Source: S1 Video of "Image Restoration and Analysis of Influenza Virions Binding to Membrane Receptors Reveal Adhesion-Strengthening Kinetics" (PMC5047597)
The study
The authors film single fluorescent influenza X31 (H3N2) virions at glass-supported lipid bilayers containing different glycolipids, to measure how often virions bind and how long they stay. They also develop image processing for noisy single-particle movies.

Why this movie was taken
It is the condition with 1 mol% aGM1, a glycolipid without sialic acid; the others (GM1, GM3, GD1a) carry it. The bilayer also contains POPC and POPG. There are no cells. Viral membranes are labelled with the lipophilic dye R18, so virions appear as white spots on a dark, noisy background. TIRF microscopy (100x objective, 561 nm laser) lights only about 100 nm above the glass. Flow in the microfluidic channel is stopped; 25°C, pH 7. Single panel, original footage without noise restoration; illumination is uneven. One frame per second (100 ms exposure), first 300 s of recording, which begins about 60 s after virus loading. Field about 82 µm wide (about 0.16 µm per pixel); no printed clock or scale bar.

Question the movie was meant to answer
Do virions appear at this bilayer, how many, and how long does each stay or move?

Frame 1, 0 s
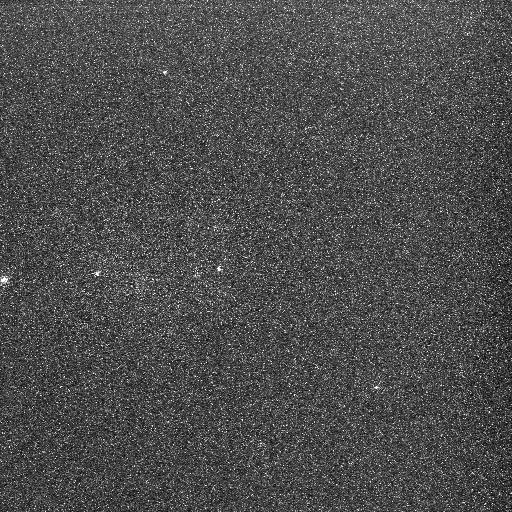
Influenza virions normally hold onto a host membrane through many hemagglutinin (HA) trimers, each gripping a terminal sialic acid only weakly, so a stable hold needs several bonds at once; neuraminidase can cut these sugars and help release the virus. Here the bilayer stands in for the cell surface, but its aGM1 ends in galactose and offers HA no sialic acid. Negatively charged POPG probably also discourages contact. At pH 7, HA should stay in its pre-fusion form, so the movie probes attachment rather than fusion: how many virions settle without the receptor, and how long they stay. With flow stopped, they reach the membrane by diffusion, and R18 in their envelopes reveals them only within about 100 nm of the glass.

About a minute after loading, the surface is almost empty: roughly five distinct virions are scattered over the 82 µm field, with perhaps a fainter one beside the central virion. The brightest, at the field's edge, may carry more dye or be a small cluster. A freely diffusing virion would travel about a micrometre during the 100 ms exposure and blur, so these compact spots are probably particles held at the surface, by nonspecific adhesion or bilayer defects. Later frames must show how long they remain.

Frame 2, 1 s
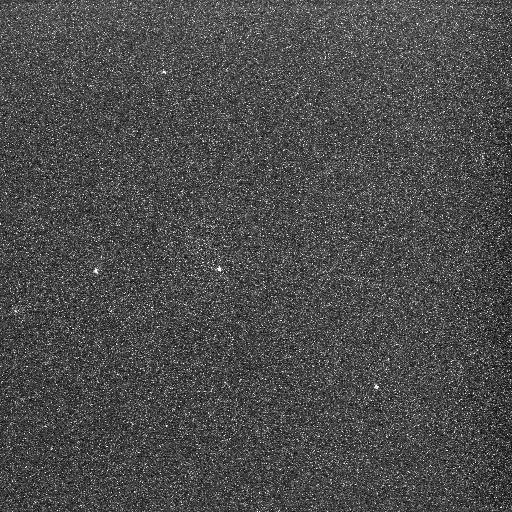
Three or four virions are holding on to the aGM1 bilayer while others only visit: two stayed in place to within a fraction of a micrometre, the central one and the one far to its right, and the uppermost barely shifted. The virion left of centre moved about 0.4 µm while the central one did not, so this is not stage drift. That step is far below the few micrometres a free virion would cover in a second, so it is probably loosely attached, perhaps to mobile lipids or by a few weak contacts.

The brightest virion, at the field's edge, is gone. It may have returned to solution or slipped out of view; a fainter spot about 5 µm away could be the same particle, which free diffusion allows, or a new arrival. The earlier reading of every compact spot as held was too generous: that one was probably passing. The faint candidate beside the central virion is no longer distinguishable either, so it was a brief visitor or noise.

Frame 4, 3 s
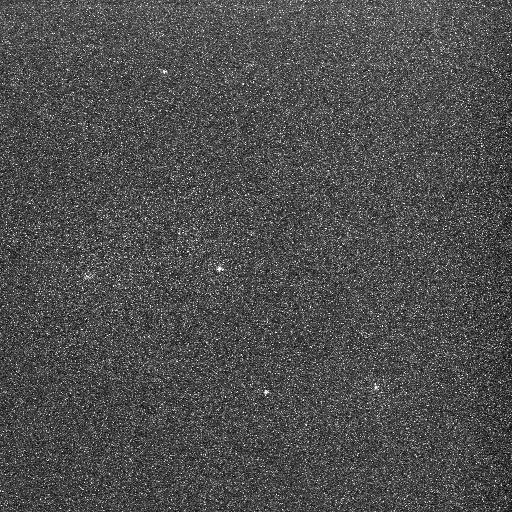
The aGM1 bilayer now shows three kinds of contact: holding, wandering and brief visits. The central virion, the uppermost one and the one far to the right stay within about 0.2 µm, so adhesion pins them, probably nonspecifically or at bilayer defects, since HA has no sialic acid here.

The virion left of centre supports the loose-attachment reading: it moved about 0.6 µm, then about 1.4 µm, and is now dim and smeared. It is probably losing contacts, so that it shifts during the exposure or rises into weaker TIRF light.

The faint virion near the edge brightened into a diffuse spot at 2 s, close to where it had been, and was gone at 3 s. It probably hovered nearer the surface without being caught, then left. Meanwhile, a new virion appeared between the central and right ones at 2 s and is still visible about 1 µm away, a step small enough for a weakly held, mobile particle. Arrivals and losses roughly balance so far.

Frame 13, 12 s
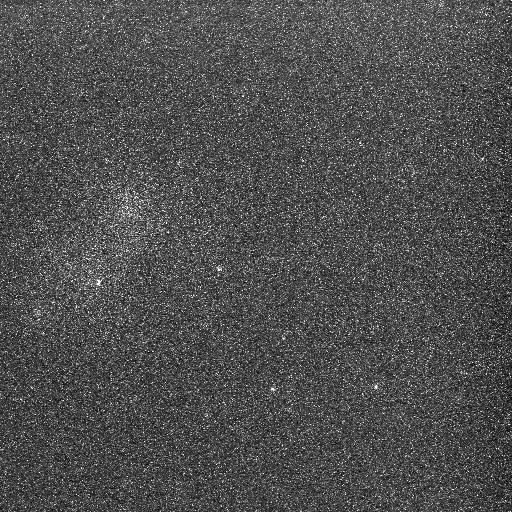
The aGM1 bilayer is holding some virions for many seconds despite offering HA no sialic acid. The central and far-right virions have not moved, and a faint newcomer that landed above the lower-middle one at about 7 s has stayed put. The lower-middle virion shifted less than 1 µm, then stopped from 5 s, as if mobile contact had become pinned, perhaps at a defect.

The left virion was not letting go, as I suggested: it is sharp again from 4 s, then roams in one-second steps of about 0.4-2 µm while staying within about 4 µm. That corresponds to roughly 0.4 µm²/s, well below a free virion and nearer the 1.8 µm²/s measured for GM1 in a supported bilayer [PMC3828148], so it probably slides with fluid lipids through few contacts.

The uppermost virion fluctuates but stays visible to 10 s and is gone a second later. So abrupt a loss means it probably detached, since R18 bleaching would fade it gradually. A broad glow, over 10 µm long, now surrounds the left virion; it is probably an out-of-focus labelled aggregate or membrane fragment in solution, not virions binding.

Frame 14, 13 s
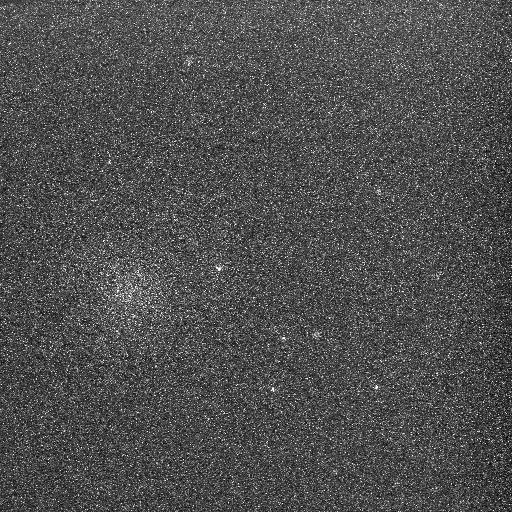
The aGM1 bilayer keeps its pinned virions while the loosely held one drops out of view. The central, far-right and lower-middle virions, and the faint one above the lower-middle, stay put, consistent with several weak nonspecific contacts or defects holding them. The roaming left virion is missing at 13 s. It may have lost its last few contacts, but it also smeared and recovered at 3-4 s, so one frame cannot establish detachment. The faint spot that appears almost 20 µm away is too far for lipid-borne sliding.

Several dim, diffuse spots appear, including one about 5 µm to the right of the faint held virion; these are probably virions passing near the surface, not yet captured.

The broad glow shifted by roughly 10 µm in a second and became rounder, while the held virions did not move. That supports a labelled aggregate in solution, probably carried by residual flow or convection, since a large body would diffuse more slowly.

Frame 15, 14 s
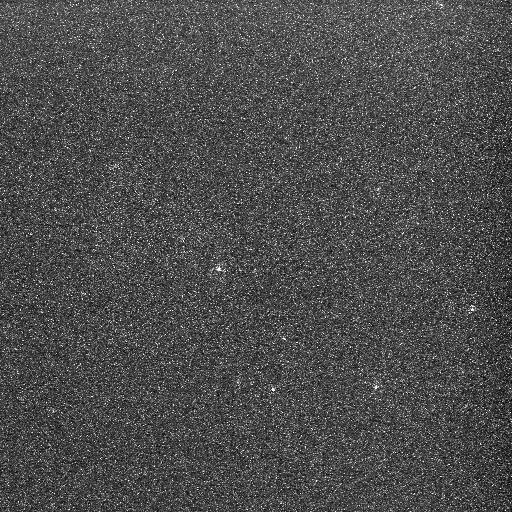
The aGM1 bilayer keeps its four held virions while the solution above it changes within a second. The central, far-right, lower-middle and faint upper neighbour virions all stay in place, so their contacts probably break more slowly than this. The central one looks broader, perhaps because another virion is passing close by, but one frame cannot show that.

The broad glow is gone. R18 spread through the bilayer would take many seconds to disperse over 10 µm, so this rapid loss argues against a fusion-like dye release and supports an aggregate drifting away in solution.

With that glow cleared, the roaming left virion is still missing, which makes detachment more likely, though bleaching remains possible. The diffuse spot beside the faint held virion has also gone, as expected for an uncaptured visitor.

A bright virion now appears near the right edge, almost 8 µm from the nearest earlier faint spot, so it is probably a new arrival. Whether it has been captured is not yet clear.

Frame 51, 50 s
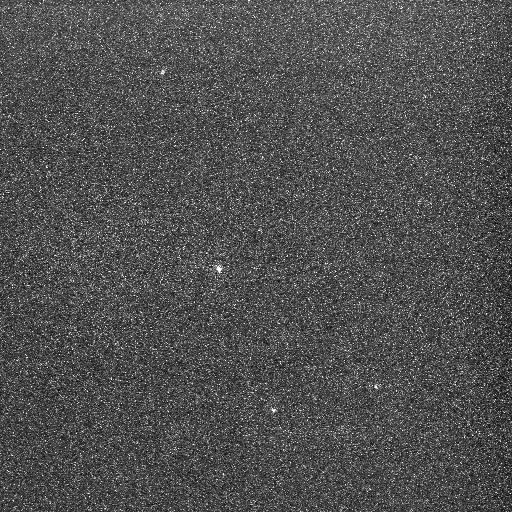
The aGM1 bilayer keeps exchanging virions while holding only about four bright ones at once, so landing remains rare but some contacts last tens of seconds. The central and far-right virions have stayed fixed for 50 s.

The lower-middle virion slipped about 3.4 µm between 24 and 27 s, passing through intermediate positions at unchanged brightness, then stopped. It probably lost its pinning contacts, slid with the lipids and was caught again, so its earlier pinning was temporary.

At 32 s a virion appears at the spot the uppermost one left at 10 s, matching it to about 0.1 µm after some 20 s of darkness, and stays. A chance landing there is very unlikely, so that spot is probably a sticky site or defect, or the same virion came back to it.

The faint virion above the lower-middle one fades after about 27 s and is lost soon after 33 s, a hold of some 26 s. The arrival near the right edge sat still only from 14 to 16 s. The central virion is about a quarter brighter from 34 s; it may sit closer to the glass or have been joined by another particle. About ten much fainter fixed spots also persist, probably weakly labelled virions or fragments.

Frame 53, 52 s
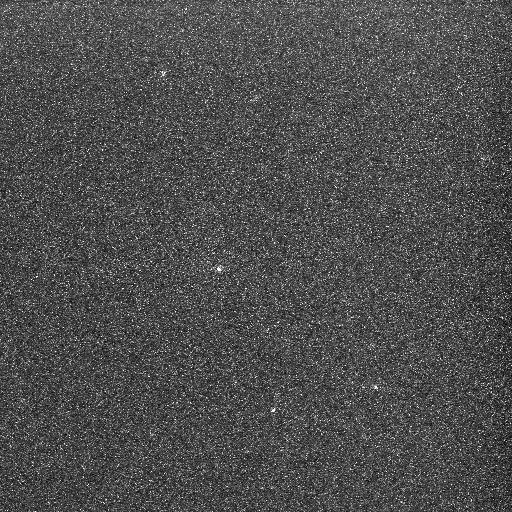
The aGM1 bilayer keeps the same four bright virions while others come close and leave without being caught. The central, far-right and lower-middle virions stay within about 0.2 µm. The upper one, back at the uppermost site since 32 s, keeps its place and stays within its usual flicker, so nothing here shows its contacts loosening.

At 51 s several dim, diffuse spots appear across the left and middle of the field, and all are gone a second later. They are probably virions diffusing through the TIRF layer, so solution still delivers particles, and it is capture that mostly fails, as expected without sialic acid for HA. The faint spot between that upper virion and the right edge at 52 s lies over 10 µm from any of them, so it is probably another visitor.

The central virion dips at 52 s, but only by about as much as it has flickered from second to second, so its brightening since 34 s still stands.

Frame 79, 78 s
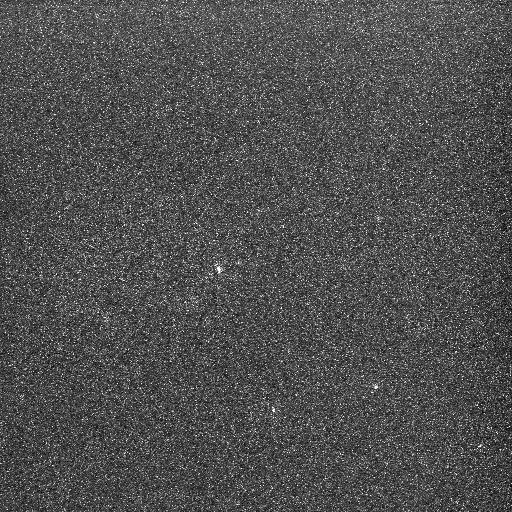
The aGM1 bilayer goes from four bright held virions to three. The virion at the uppermost site stays from 32 to 63 s, brightens for its last few seconds, then vanishes within one second. So abrupt a loss at high brightness points to release rather than gradual R18 bleaching. The late brightening may be the virion moving closer to the glass or a second particle passing over it. The same site has now held a virion twice, for at least 10 s and for about 31 s.

The central, far-right and lower-middle virions stay fixed. The first two have now held for 78 s, as expected for a few unusually sticky spots, perhaps bilayer defects.

A faint virion left of the central one is also held, near one place from about 55 to 70 s. From 71 to 76 s a faint spot creeps slowly about 4 µm away, possibly the same particle caught again.

Other virions reach the surface but leave quickly: one appears at the left edge at 61 s, and a very bright one near the right edge is seen only at 65 s. The bright one may be a small cluster; more envelope area did not secure it.

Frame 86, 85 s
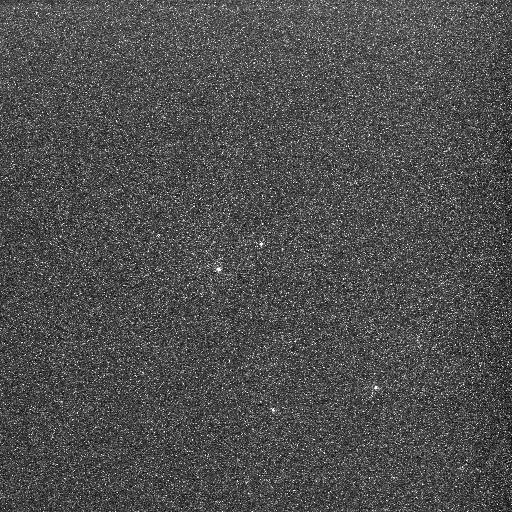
The aGM1 bilayer gains a fourth held virion, which lands about 8 µm from the central one between 82 and 83 s. It stays at the same spot through 85 s, so it was stopped almost at once rather than sliding with the lipids. Three sightings are enough to suggest capture, probably by nonspecific contacts or a defect, but not to say how firmly it is held.

The central, far-right and lower-middle virions remain fixed, the first two now for 85 s. The far-right one dims at 82 s and recovers in place, so it did not detach.

Most encounters still fail. Two diffuse virions near the surface at 79 s are gone at 80 s. Another, above the central virion, appears about 4 µm apart at 82 and 83 s; if it is one particle, that step fits free diffusion near the membrane. Supply thus exceeds capture, as expected when HA finds no sialic acid.

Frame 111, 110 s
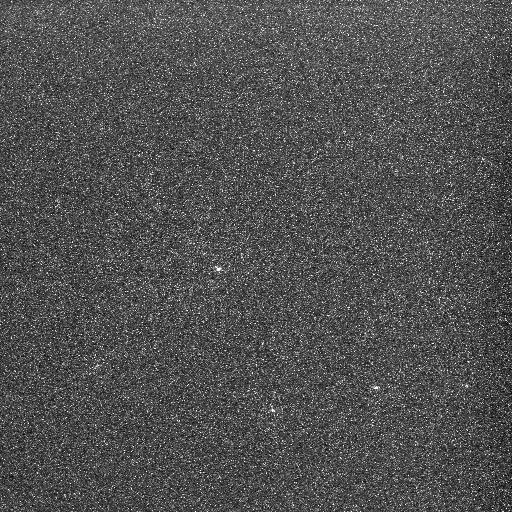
The aGM1 bilayer loses its newest virion and makes two more short captures, so it still holds only about four bright virions and these do not accumulate. The virion that landed near the central one at 83 s is in place at 89 s and gone at 90 s. It was held for about 7 s, probably by a few weak contacts that broke together. R18 bleaching is less likely, because the central, far-right and lower-middle virions have lost no brightness to match.

Those three have not moved, the lower-middle one now for 83 s. Such different hold times suggest that the bilayer has a few unusually sticky sites or defects and is otherwise weakly adhesive.

A virion in the lower right sits at one spot from 89 to 92 s and leaves. Another, faint, about 15 µm beyond the far-right one, stays at one place from 106 to 110 s, so it is captured. A much fainter spot toward the lower right corner, fixed since about 85 s, is accumulating rather than exchanging; it may be a weakly labelled virion or a fragment. Other diffuse spots, such as one between the lower-middle and far-right virions at 98 s, do not last.

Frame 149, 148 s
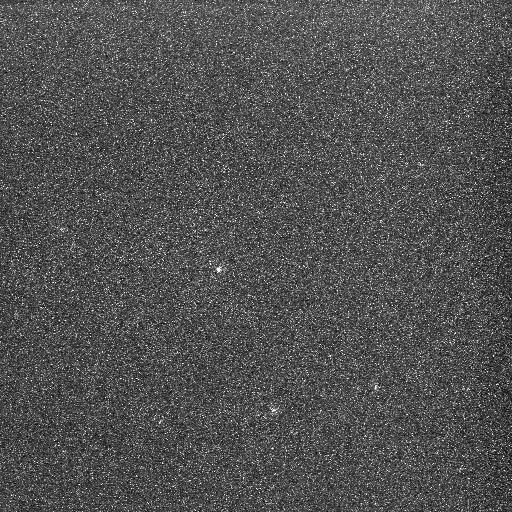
The aGM1 bilayer gains one lasting attachment in nearly 40 s. A virion lands close to the left edge at 124 s, stays bright until about 136 s, then remains dimly at the same place to 148 s. It may have rolled or lifted slightly in the TIRF light while keeping its contacts. The faint virion beyond the far-right one is gone by 112 s, after about 6 s. The central and far-right virions have now held for 148 s, and the lower-middle one for 2 min. Persistence at a few places, while most newcomers fail, suggests rare sticky defects or unusually adhesive particles rather than a receptor present throughout the membrane.

Below the far-right virion, a bright virion is followed almost every second from 118 to 133 s. It stays within about 7 µm, taking one-second steps of about 1.5 µm (at most 3 µm), against roughly 4 µm for a free virion, so it is probably sliding with the lipids through few contacts before it leaves.

Others only visit: a bright one beside the far-right virion at 115-116 s and another in the upper left at 123 s. The lower-middle virion looks broader at 148 s, but one noisy frame cannot show loosening.

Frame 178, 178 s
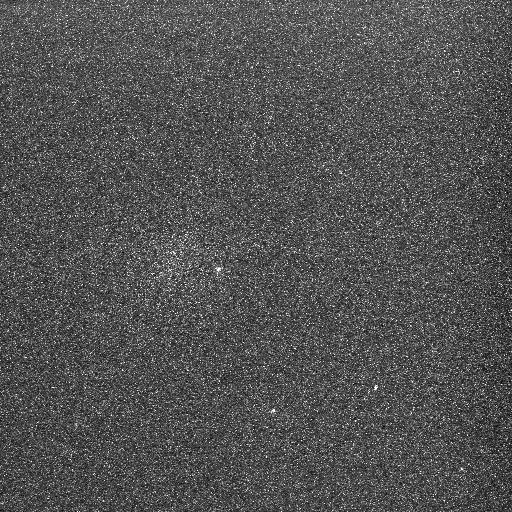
The aGM1 bilayer holds the same three bright virions, and the left-edge one also stays on dimly, so four contacts persist. The central and far-right virions have now held for 178 s and the lower-middle one for about 2.5 min. The lower-middle virion is compact again from 154 s, so its broader look at 148 s was not loosening.

A faint fixed spot appears in the upper middle at 152 s and remains, and another comes up nearer the top soon after. These are much dimmer than the bright virions and do not leave, so they are probably weakly labelled virions or fragments that stick.

Solution keeps supplying brighter particles, but they fail to stay: virions appear in the left half at 154 and 159 s, and another about 3 µm from the far-right one at 168 s, and none keeps its place. For these, capture rather than arrival remains limiting, as expected when HA finds no sialic acid.

A broad glow, roughly 10 µm wide, appears beside the central virion at 178 s. It resembles the one at 12-13 s and is probably another out-of-focus labelled aggregate. Dye released by fusion is less likely: no held virion disappears, and one virion carries little R18 to spread so widely.

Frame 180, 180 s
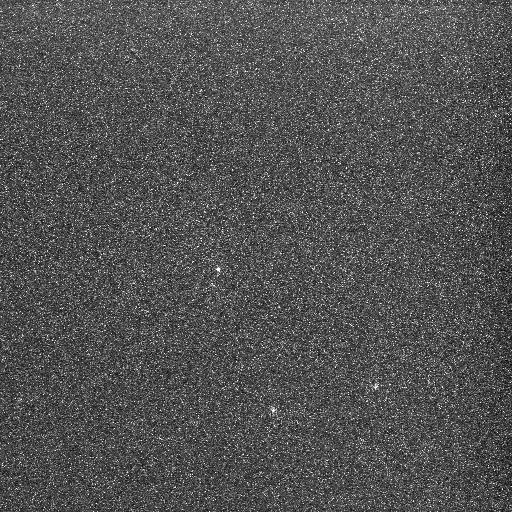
The aGM1 bilayer still holds its three bright virions, while material in the solution above comes and goes within seconds. The central, far-right and lower-middle virions stay within about 0.2 µm, the first two now for 180 s. The left-edge virion, dim for the past 40 s, is too faint to be sure of in these single frames. The far-right and lower-middle ones look dimmer and more spread at 180 s, but one noisy frame cannot show loosening.

The broad glow beside the central virion falls to about a quarter at 179 s and is gone by 180 s. R18 diffusing in a bilayer would probably need longer to disperse over 10 µm, so this supports a labelled aggregate drifting away from the surface rather than fusion.

Capture continues to fail. A virion about 18 µm to the right of the central one appears only at 179 s. In the lower left, faint spots at 178 and 179 s lie about 3 µm apart, which fits one virion diffusing near the membrane or two separate visits; neither remains at 180 s.

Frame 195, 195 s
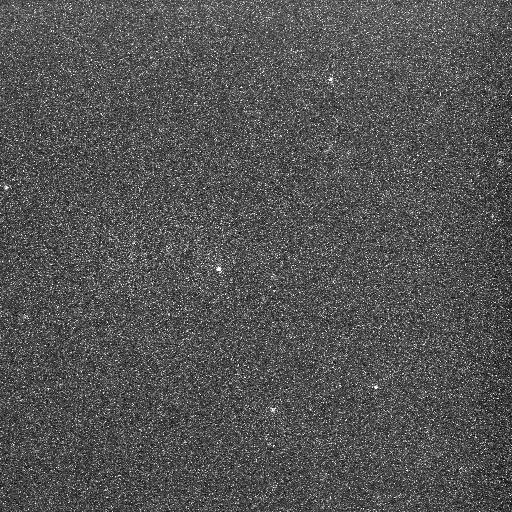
The aGM1 bilayer makes two new captures close together, while its three old virions remain fixed, the central and far-right ones now for 195 s. One virion lands in the upper part of the field at 185 s and holds its position for at least 10 s. Another, about 14 µm left of the central virion, lands at 188 s; it is barely visible at 195 s, but it is at one spot in most frames from then on, so it was caught.

The virion at the left edge is not new. It sits exactly where one landed at 124 s and has been visible dimly since, and it only brightens again by 194 s. It may have moved closer to the glass, or a second virion may have joined it at the same sticky spot.

The newcomers stop without sliding, as expected for defects or weak nonspecific contacts. With so few landings, this burst may be chance rather than a stickier membrane. Elsewhere visitors still leave, including one near the right edge at 183 s.

A faint broad glow left of the central virion at 195 s is probably another labelled aggregate in solution.

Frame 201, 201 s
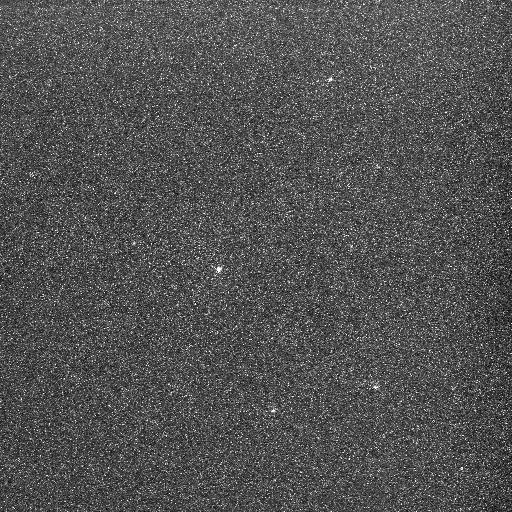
The aGM1 bilayer keeps its two recent captures, loses an old one and shows sliding contact again. The three oldest virions remain fixed, the central and far-right ones now for 201 s, and the upper newcomer has held for 16 s. The virion left of the central one stays at its spot through 201 s, faint but captured.

The left-edge virion stays bright to 198 s, dims at 199 s and is gone by 200 s. Its site had been occupied for about 75 s, since 124 s, so holds longer than a minute are not limited to the three oldest virions. It vanished within about a second of being bright, so its last contacts probably broke; bleaching would have been gradual.

In the upper right, a faint virion seen from 196 to 201 s wanders in steps of about 0.5-2.6 µm while staying within a few micrometres. Free virions would usually leave sooner, so it is probably sliding with lipids through few contacts, as the early roaming virion did.

Below the central virion, a pair of spots seen only at 196 s marks passing visitors, or one virion moving during the exposure.

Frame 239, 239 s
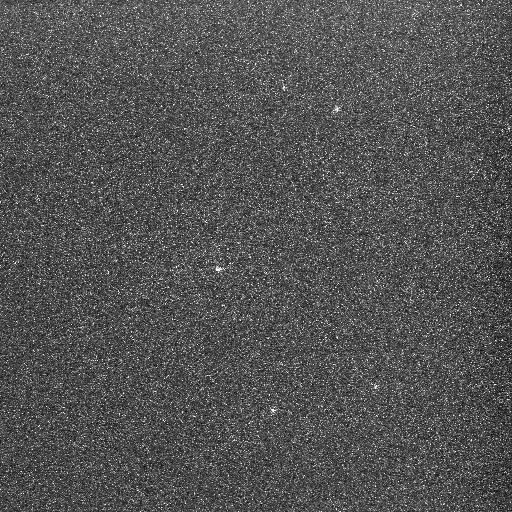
The aGM1 bilayer loses both recent captures and returns to its three bright old virions, the central and far-right ones now fixed for 239 s. The upper newcomer stays bright at its spot through 220 s and is gone a second later, a hold of 36 s; sudden loss at steady brightness favours release over gradual R18 bleaching. The faint virion left of the central one lasts from 188 to 231 s, then also disappears at undiminished brightness, probably by detachment.

The wandering upper-right virion strengthens the sliding reading. Followed nearly every second from 196 to 233 s, it moves in steps averaging about 1 µm, stops dead from 207 to 218 s, then moves again. Free diffusion would carry it much farther, so a few mobile lipid contacts probably hold it, and for 12 s something pins it, perhaps a defect.

A faint particle lands below the central virion at about 211 s and stays fixed through 239 s. It is much dimmer than the bright virions, so it is probably weakly labelled, but it has not been released.

At 239 s a bright virion sits about 5 µm from the lost upper one, probably a new arrival; capture is unproven.

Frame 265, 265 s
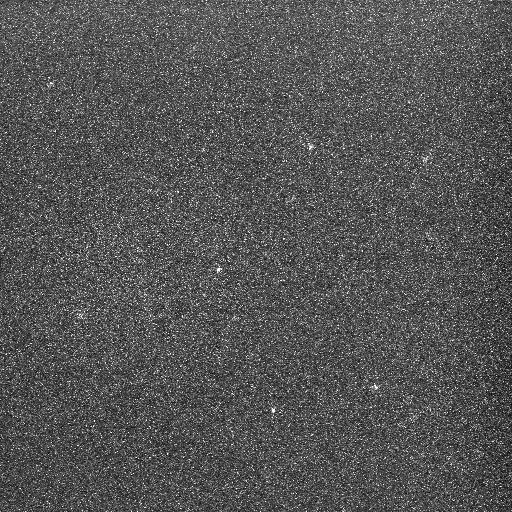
The aGM1 bilayer now carries several sliding virions alongside its pinned ones, so mobile contact looks more common than in earlier intervals. Two virions, one in the upper left and one in the upper middle, can be followed almost every second from 250-251 to 265 s, in steps averaging about 1.5 µm and at most 3.6 µm. A free virion would step about 4 µm in that time and soon leave the TIRF layer, so they are probably tethered by a few weak contacts to fluid lipids. From 262 s the upper-left one stands still, perhaps caught at a defect. A third, near the central virion, makes similar steps from 248 to 265 s, though its identity is less certain at the end.

A different newcomer, on the upper right, lands at 247 s and stays fixed to 265 s. A diffuse halo builds around it after about 261 s without its centre dimming, which could be particles hovering nearby or some R18 leaking out. The three old virions hold, the central and far-right ones now for 265 s, as does the faint particle below the central one. Two more faint fixed spots appear at about 243 and 254 s.

The bright arrival of 239 s was only a visitor, gone from its spot by 240 s, as was a brighter one near the right edge at 248-249 s. The extra contacts may be chance, since numbers remain small.

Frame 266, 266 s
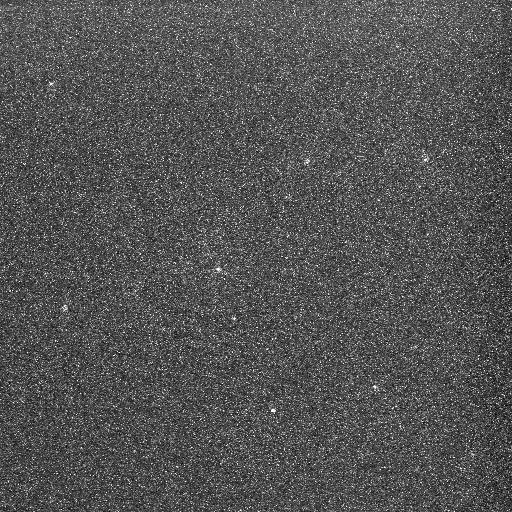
The aGM1 bilayer shows mobile and pinned contact side by side. The upper-middle virion moves about 2.4 µm in one second, larger than its usual step of about 1.3 µm but less than its largest since 250 s, 3.6 µm. It is therefore still behaving as before; nothing here requires it to have let go.

The upper-left virion, which slid until 261 s, stays within about 0.2 µm as it has since 262 s. Over four seconds a particle sliding at its earlier rate would usually have moved a few micrometres, so this is a real pause, perhaps at a defect.

In the left part of the field, a dim, smeared spot is replaced by a more compact one about 2.6 µm away. A spot was already there at 264 s, so this is probably one virion wandering near or on the membrane; replacement by another is possible.

The upper-right newcomer and the three old virions remain pinned, the central and far-right ones now for 266 s. The faint particle below the central virion is also still in place.

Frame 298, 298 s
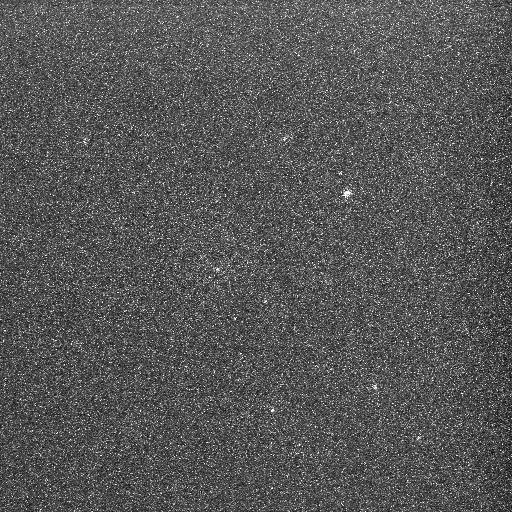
The aGM1 bilayer keeps its lasting contacts while one pinned virion comes apart. The upper-right virion, fixed since 247 s, dims from about 274 s and its compact core is lost by about 280 s, but its fluorescence does not leave with it. A faint halo a few micrometres wide replaces the core and stays to 298 s, with summed signal no lower than before. Virions released elsewhere in this movie left nothing behind. R18 may therefore have passed into the membrane, as in hemifusion, which has occasionally been seen with X31 at neutral pH [PMC3578201]. That event normally gives a sharp flare, and the dye should disperse faster than this, so a virion jittering on a loose tether, or an aggregate overhead, remains possible.

The upper-middle virion slides throughout, now for 49 s since 250 s. The upper-left one starts moving again at 268 s and is probably the same particle until 294 s, apart from one uncertain stretch near 283-286 s. A bright particle on the left wanders within a few micrometres from 264 to 274 s before leaving, so it too was probably loosely held.

The central and far-right virions have held for 298 s, the lower-middle one for over 4.5 min, and the faint particle below the central one for 87 s. Another very bright particle appears at 298 s, too late to judge capture.

